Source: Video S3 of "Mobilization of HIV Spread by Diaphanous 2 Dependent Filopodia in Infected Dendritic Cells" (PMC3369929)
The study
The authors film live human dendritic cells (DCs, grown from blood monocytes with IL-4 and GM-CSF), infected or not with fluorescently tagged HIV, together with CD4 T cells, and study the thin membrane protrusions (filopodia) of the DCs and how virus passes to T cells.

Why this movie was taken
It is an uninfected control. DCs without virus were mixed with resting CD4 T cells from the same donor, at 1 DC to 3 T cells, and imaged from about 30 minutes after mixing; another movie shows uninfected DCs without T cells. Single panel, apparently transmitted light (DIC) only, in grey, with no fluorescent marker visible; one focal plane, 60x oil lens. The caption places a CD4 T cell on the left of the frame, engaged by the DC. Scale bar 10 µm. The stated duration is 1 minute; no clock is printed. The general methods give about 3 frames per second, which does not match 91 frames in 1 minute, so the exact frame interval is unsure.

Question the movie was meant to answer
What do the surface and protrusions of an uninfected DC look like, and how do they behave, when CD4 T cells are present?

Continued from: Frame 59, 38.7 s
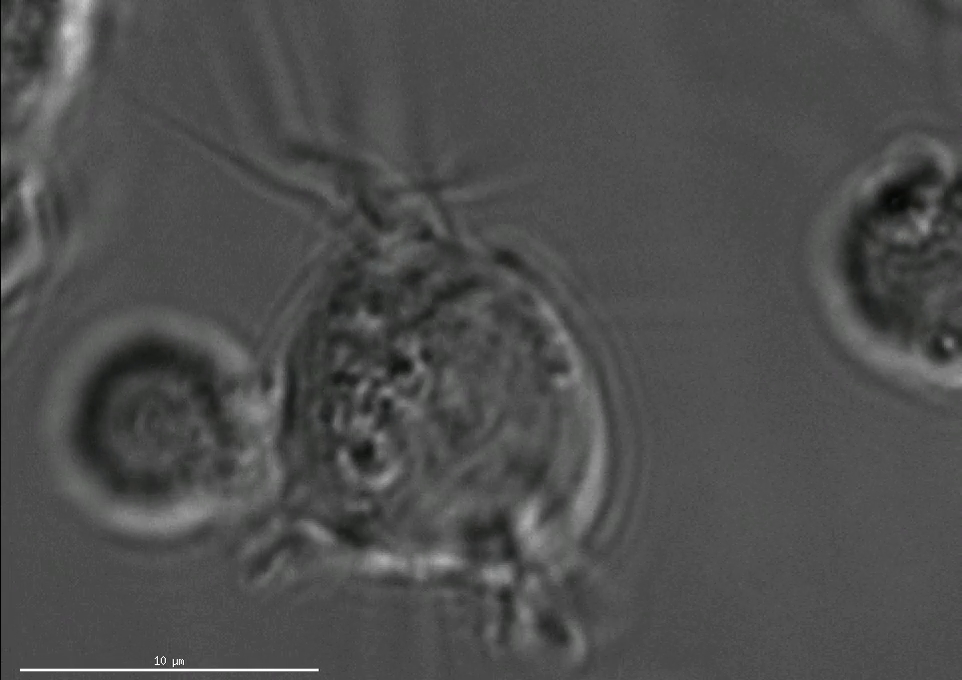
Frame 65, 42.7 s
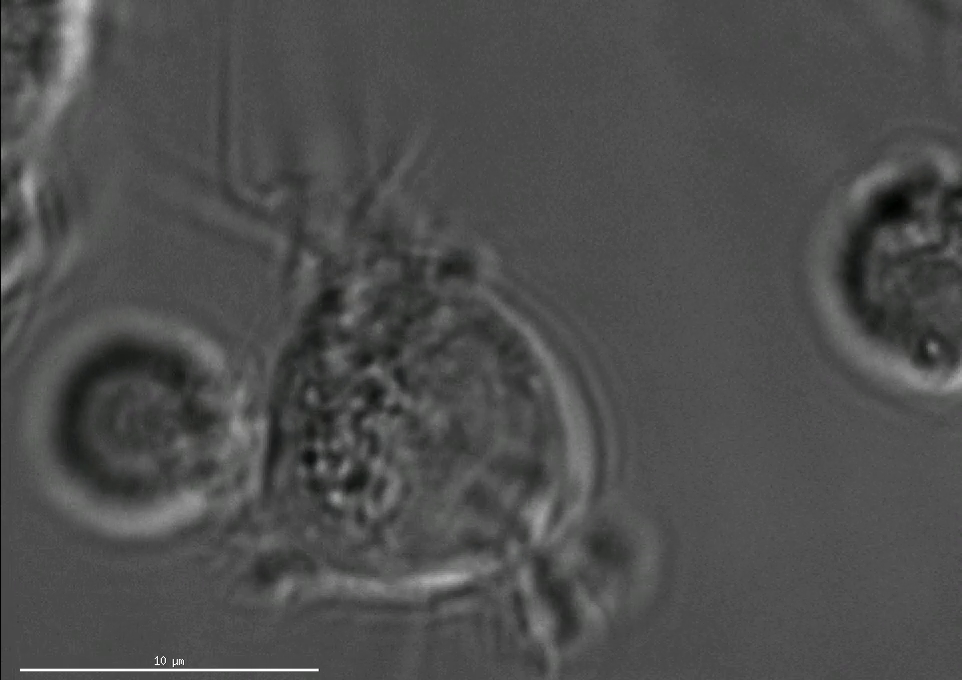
The T cell continues to slip outward and the bridge to the DC stretches further. The T-cell body moves about 0.75 µm while the DC's facing edge follows by only about 0.35 µm, so the textured zone between them lengthens by about 0.4 µm, its longest so far. The T cell's own apparent size does not change, so it has probably not simply left focus. The DC edge following in the same direction supports a mechanically anchored contact.

The DC interior turns by about another 10° in the same sense as before, its granules moving about 1 µm down along the contact side while the T cell stays at the same level. So the interior or the whole DC is rolling past a contact that does not travel round with it. The narrow apex relaxes into a broad, blunt shoulder, as expected if cortical contraction there eased. A long shaft on the T-cell side, leaning about 35° soon after 40.7 s, is upright by 42.7 s, turning above a sharp elbow, against the sense of the interior, so rolling alone cannot explain it. The far shaft rises from nearly horizontal.

Below, the edge smooths and bows outward as the ruffle near the T cell flattens. A rounded, out-of-focus lobe appears beside a lengthening spike, probably refolding veil. The large vesicle resolves into smaller granules, probably through refocusing. The outermost stay about 1.4 µm from the contact-facing edge, closer than I had stated, but without approaching.

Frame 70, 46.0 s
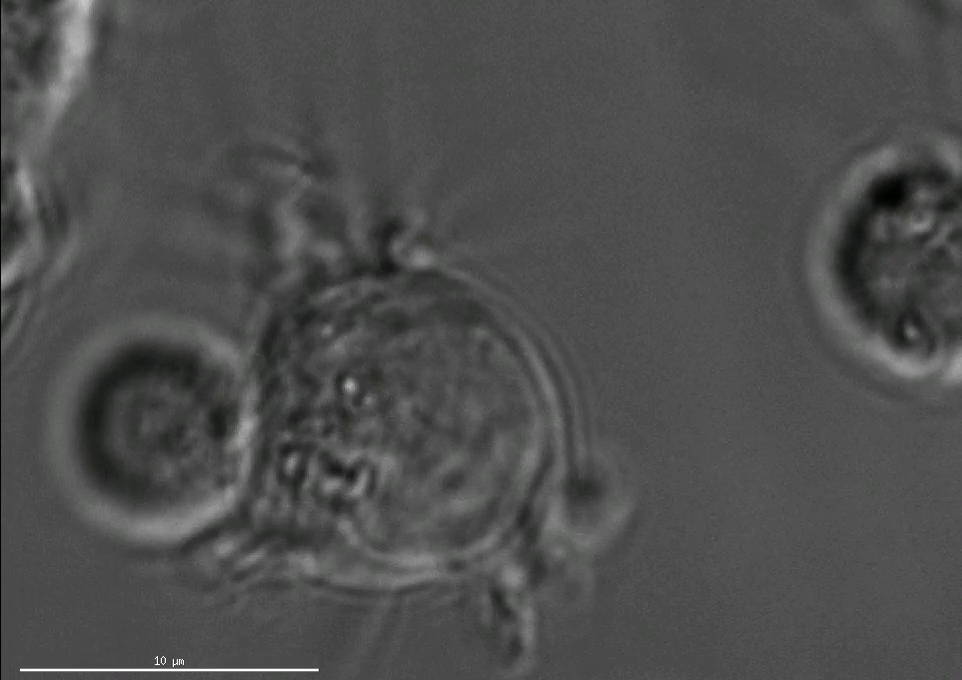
The DC and T cell draw back together: the T cell moves about 0.7 µm toward the DC while the DC's facing edge advances about 0.4-0.5 µm, and the textured bridge shortens by about 1.2 µm into a sharp, flat contact line about 4 µm long. This recovery fits stretched but anchored membrane recoiling after the slip. The DC body also shifts about 0.9 µm toward the T cell, more than its edge does, so it may be pressing against it, or contracting. The pair tilting back in depth could look similar.

Above its elbow, the long shaft on the T-cell side swings from upright to nearly horizontal over the DC, fastest from 44.0 to 44.7 s, then looks shorter and bent. Meanwhile its neighbour turns upright in the opposite sense, so the hinge lies within the process, not only at its cortical root. Beneath the T cell, ruffled folds return to its lower flank by 46.0 s.

The smooth, rounded outline of the probable nucleus sharpens from 45.3 s as many granules fade, suggesting a focus change. The remaining granules move with the DC edge, about 1 µm behind it, without clear delivery to the contact.

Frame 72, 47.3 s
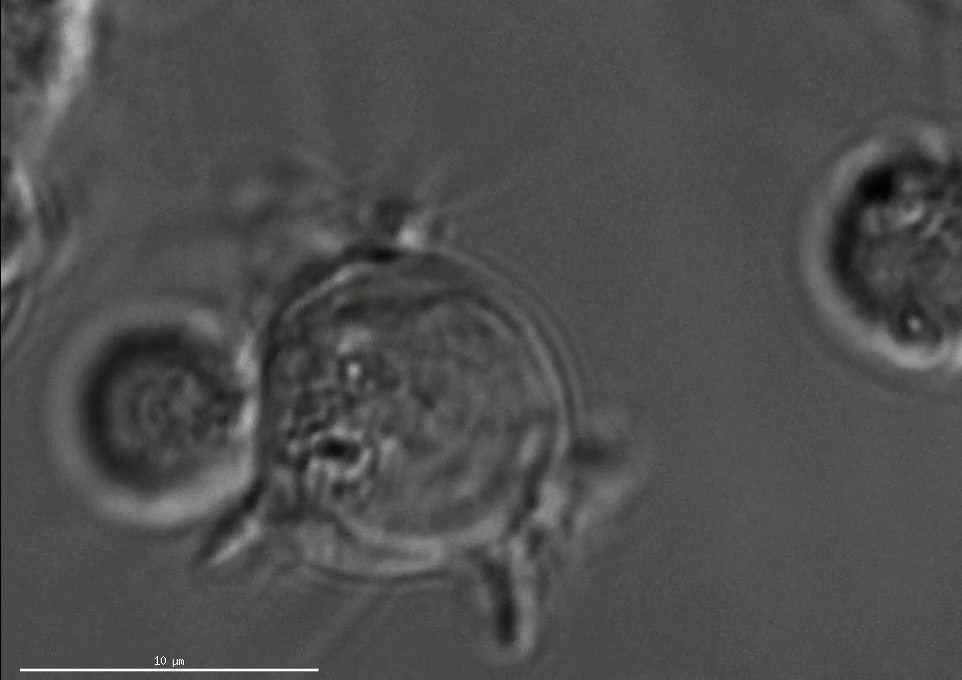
The DC gathers its loose folds beside the T cell into one firm protrusion without losing its grip. At 46.0 s several ruffled folds lie along the T cell's lower flank; by 47.3 s they have become a single pointed spike about 3 µm long that angles away from it. Folding or bundling of existing membrane probably explains this better than new growth, since ruffles disappear as the spike sharpens. The spike adds no clear contact area, yet the main face stays straight, sharp and about 4-5 µm long, so adhesion does not depend on those ruffles.

Opposite, the lumpy spike likewise straightens into a blunt finger, and the nearby knob shifts about 1 µm along the DC edge. The process below leans about 20° further toward the T-cell side. The elbowed shaft blurs as the cortex beneath it sharpens, so it probably tilted out of focus rather than retracted.

The pair shifts together by roughly half a micrometre. Granules rearrange around a dark core but do not converge on the contact.

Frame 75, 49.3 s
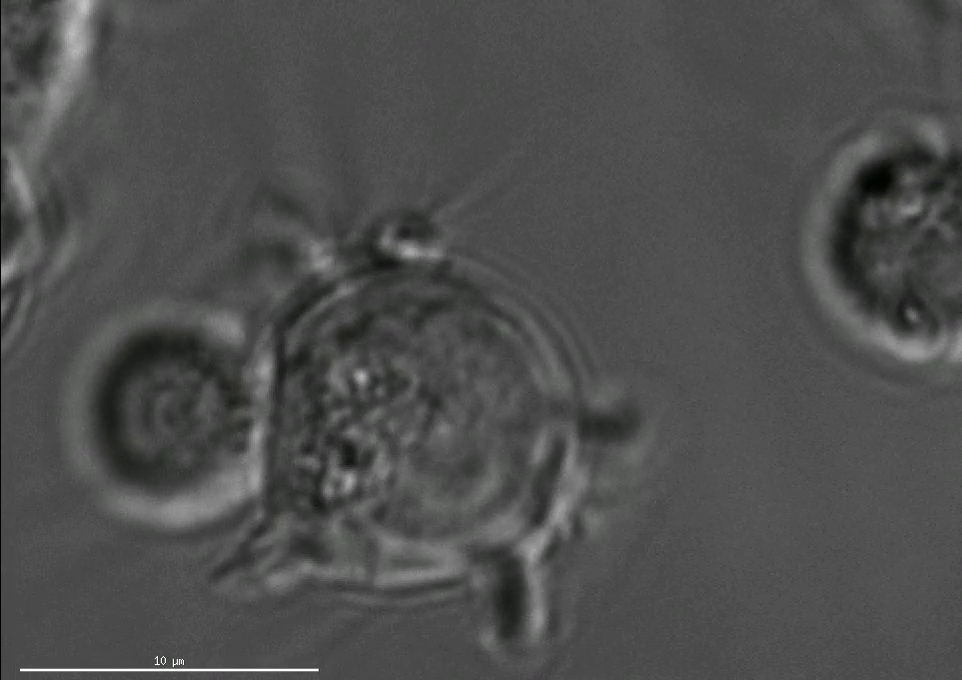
The DC unfurls the spike it had just formed beside the T cell, which supports my reading of it as bundled membrane rather than a new actin-built protrusion. It is still one pointed spike at 48.0 s, frays at 48.7 s and by 49.3 s is a pleated fan joined to the DC's lower edge. That edge changes from rounded to nearly straight between the fan and the blunt finger, as if the membrane were being pulled taut between two anchored folds.

Elsewhere, the knob on the DC's upper surface rounds into a small ring-like lobe, probably a curled fold, with a thin shaft sharpening beside it. A stubby process about 2 µm long also sharpens on the side away from the T cell; coming into focus explains both more easily than growth.

The pair drifts together by about 0.4 µm away from the T-cell side, with the flat contact intact, so the grip again outlasts the remodelling around it. Granules become more distinct over the probable nucleus, likely through refocusing, and come no closer to the contact.

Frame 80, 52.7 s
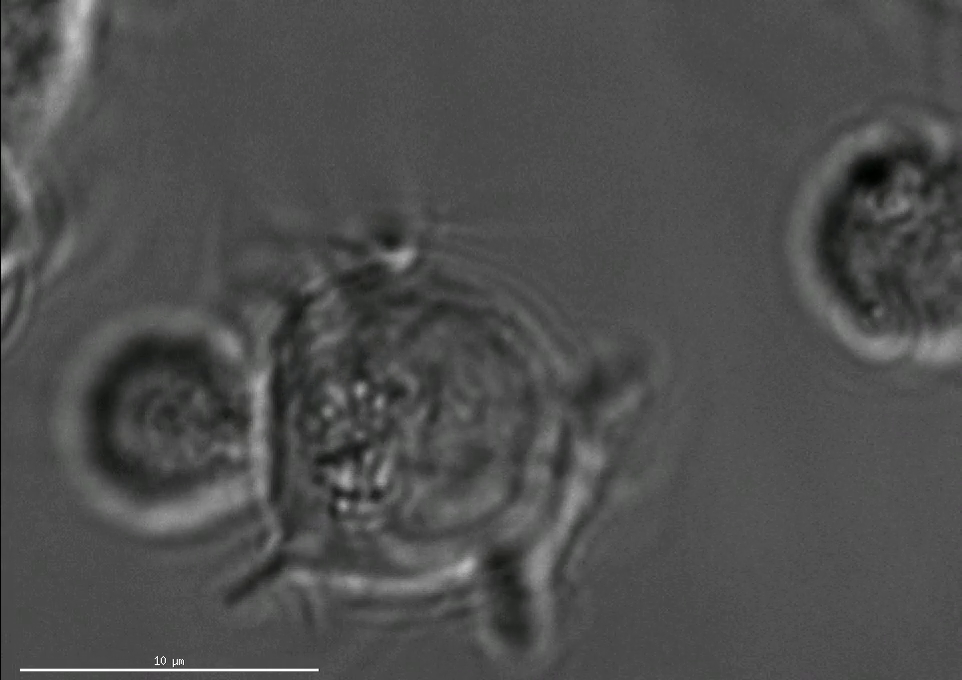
The DC folds the pleated fan beside the T cell back into one spike, completing a spike-fan-spike cycle in about five seconds. Its pleats persist at 50.0 s, merge by 50.7 s and leave a straight shaft about 2 µm long. Such quick reversal further supports folding of existing membrane over filopodium assembly. As the fan closes, the DC's edge draws into a sharp corner at the spike's root, perhaps under cortical tension.

On the side away from the T cell, the stubby process tips upward by about 30°, and a sheet edge now links it to the membrane above the blunt finger. It is therefore more likely a fold or margin of a veil than a separate process. The ring-like lobe on the upper surface shrinks to a knob, through refolding or tilting.

The T cell barely moves and keeps its long, flat contact. Granules and the probable nuclear outline sharpen together from 50.7 s, favouring refocusing; the granules stay at least 1 µm from the contact.

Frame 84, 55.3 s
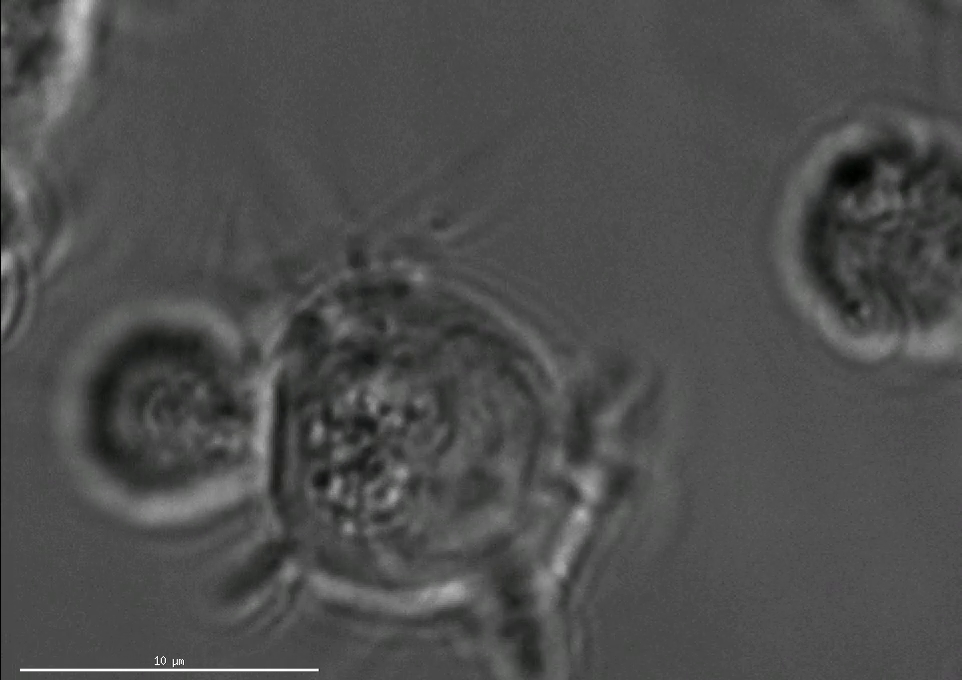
The DC body moves past the T cell, so the pair slide along each other again. The DC and its granules shift about 0.5-0.7 µm toward the lower border while the T cell moves about 0.3 µm the other way, a relative slide of nearly 1 µm, opposite in direction to the slide during the first half minute. The contact stays long, flat and sharp throughout, so the grip again survives sliding.

The straight lower border moves outward by about 0.5 µm, mostly because the whole DC shifts, and curves slightly as its tautness between the two lower anchors eases. The spike beside the T cell thickens from 54.0 s and shows parallel ridges by 55.3 s. It is probably reopening towards a fan, as it did before, though tilting could also widen it. The blunt finger slims and its tip reaches further out, consistent with a pleated fold being drawn out or unrolled.

On the upper surface, the knob flattens between 53.3 and 54.0 s, and several fine shafts splay from that region by 55.3 s. They appear too quickly for likely growth, so the knob may have been partly their gathered roots or a fold seen end-on.

The comb-like granule cluster breaks into scattered granules at 54.0-54.7 s as the probable nuclear outline weakens; refocusing, perhaps with real jostling, explains this, and they remain about 1 µm from the contact.

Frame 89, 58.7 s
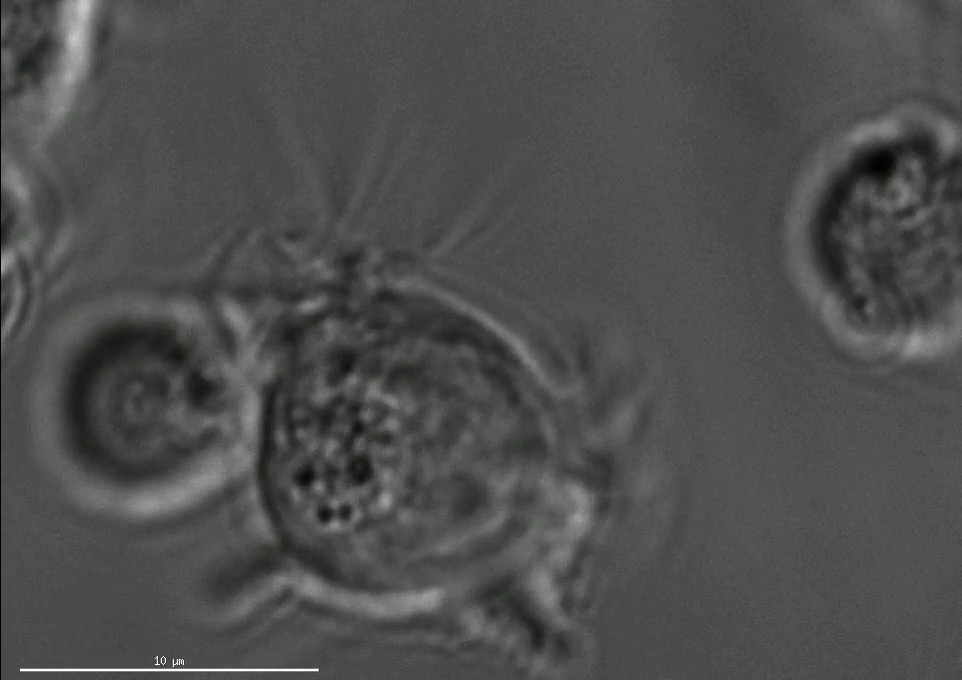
The DC lets the T-cell body slip outward again without losing it. The T cell moves about 0.8 µm, mostly after 56.7 s, while the DC's facing edge follows by only about 0.4 µm. The straight contact line bows and a broader bridge reopens between them, repeating the earlier slip and suggesting that anchored membrane stretches elastically, though tilting in depth could contribute.

From 56.7 s the DC also shows a process running from its upper shoulder across the T cell's near edge, with a fold sharpening in the notch between them. This might add adhesion, but overlap in one plane does not prove touching. Two long shafts turn upright from opposite sides, converging, which again favours local root or cortical movement over rolling.

The ridged spike did not reopen into a fan as I expected; its ridges merge and blur. The blunt finger tilts away and crumples. Several dark vesicles sharpen as the nuclear outline weakens, probably through refocusing, and stay over 1 µm from the contact.

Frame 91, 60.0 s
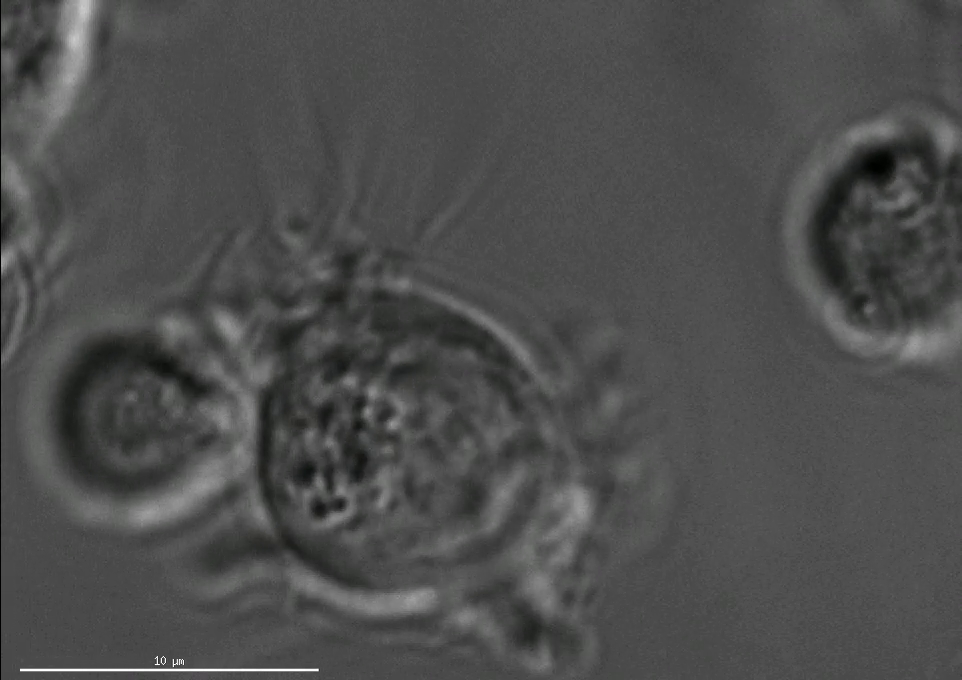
The DC still holds the T cell, but the T cell is now deforming toward its anchor. Its body slips another 0.4-0.5 µm outward and downward while the DC's facing edge stays put, and its outline changes from nearly round to a teardrop that narrows toward the DC. A rounded cell pulled against a lasting adhesion would taper this way, which strengthens my reading of stretched, anchored membrane; tilt could still contribute. Beside the fold in the notch, a second small fold sharpens against the T cell's upper edge by 59.3 s, possibly more DC membrane overlapping it.

The DC's long shafts swing by different amounts as a dense knob appears near their roots, while the spike below turns flatter and wavy, as flexible membrane would. The granules smear together and stay about 1 µm from the contact. Through this minute, the uninfected DC keeps remodelling its surface without releasing the T cell.

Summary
The dendritic cell (DC) keeps a resting T cell tethered while remodelling the rest of its surface. Adhesion molecules such as ICAM-1 and LFA-1 probably hold the pair, while cortical actin moves the folds and process roots. From 0 to 23 s, long processes swing, tip and reappear as fans. Meanwhile the T cell slides along the DC, about 2 µm by 32 s, without releasing, and slides partly back near 53-55 s. From 33 to 43 s the T-cell body also slips outward, stretching a textured bridge, as the DC interior turns roughly 15° in the image plane while several shafts swing the other way. Rolling therefore occurs but does not explain the processes. By 46 s the pair has drawn back to a sharp, flat contact. Between 47 and 53 s, membrane beside the T cell changes from spike to fan and back to spike, probably by refolding. After 56.7 s the T cell slips again, becoming teardrop-shaped by 60 s. A loosely attached neighbour wobbles by similar amounts, so drift or fluid flow may drive some body and filopodium movement. Granules remain on the T-cell side without clearly reaching the contact. Speeds depend on the uncertain clock.

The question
Partly answered. With a T cell attached, this uninfected DC has long, slender processes, blunt spikes and folded veils, and remodels them within seconds. The frames at 0.0, 23.3 and 34.0 s show long processes changing angle; those at 49.3 and 60.0 s show a pleated fan giving way to a wavier process and many fine shafts above. So neither virus nor its proteins are needed for mobile protrusions. In the matching movie without T cells, the one DC shown has a fringe of short filopodia, about 1.5-3 µm, and pleated fans reaching about 5 µm that also refold within a minute. Fans and refolding therefore do not need a T cell. Shafts of 8 µm or more are seen only here, but one cell on each side cannot show that the T cell lengthens them. One focal plane also leaves true extension, retraction and filopodium-T-cell contact unresolved.

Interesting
1. The contact slips outward until 42.7 s, recovers by 46.0 s and slips again (58.7-60.0 s), ending with a tapered T cell. Anchored membrane may stretch elastically. Moderately sure: the T cell's apparent size stays constant, which argues against simple defocus, but tilt could mimic it. Test with membrane-labelled volume imaging and LFA-1 blockade.

2. The contact slides about 2 µm along the DC by 32.0 s, then nearly 1 µm the other way by 55.3 s, without being lost. Adhesion may be a moving patch, kept by bond turnover or carried by cortical flow. Fairly sure of the slide, not of its cause. Test with labelled ICAM-1 and LFA-1 and cortical actin.

3. Spikes and fans interconvert within about five seconds (46.0-52.7 s). The DC may store membrane as pleats that open without new filopodium assembly. Moderately sure. Test with fast volumetric imaging of membrane and F-actin, with and without Arp2/3 or formin inhibitors; fixed cells would reveal passive motion from flow or thermal bending.

4. Granules stay between the contact and the probable nucleus throughout, including 0.0, 49.3 and 60.0 s. The DC may be polarised toward the T cell, or the T cell may have bound there by chance. The position is fairly certain, its cause is not. Test by tracking labelled lysosomes, centrosome and nucleus from before contact across many pairs.

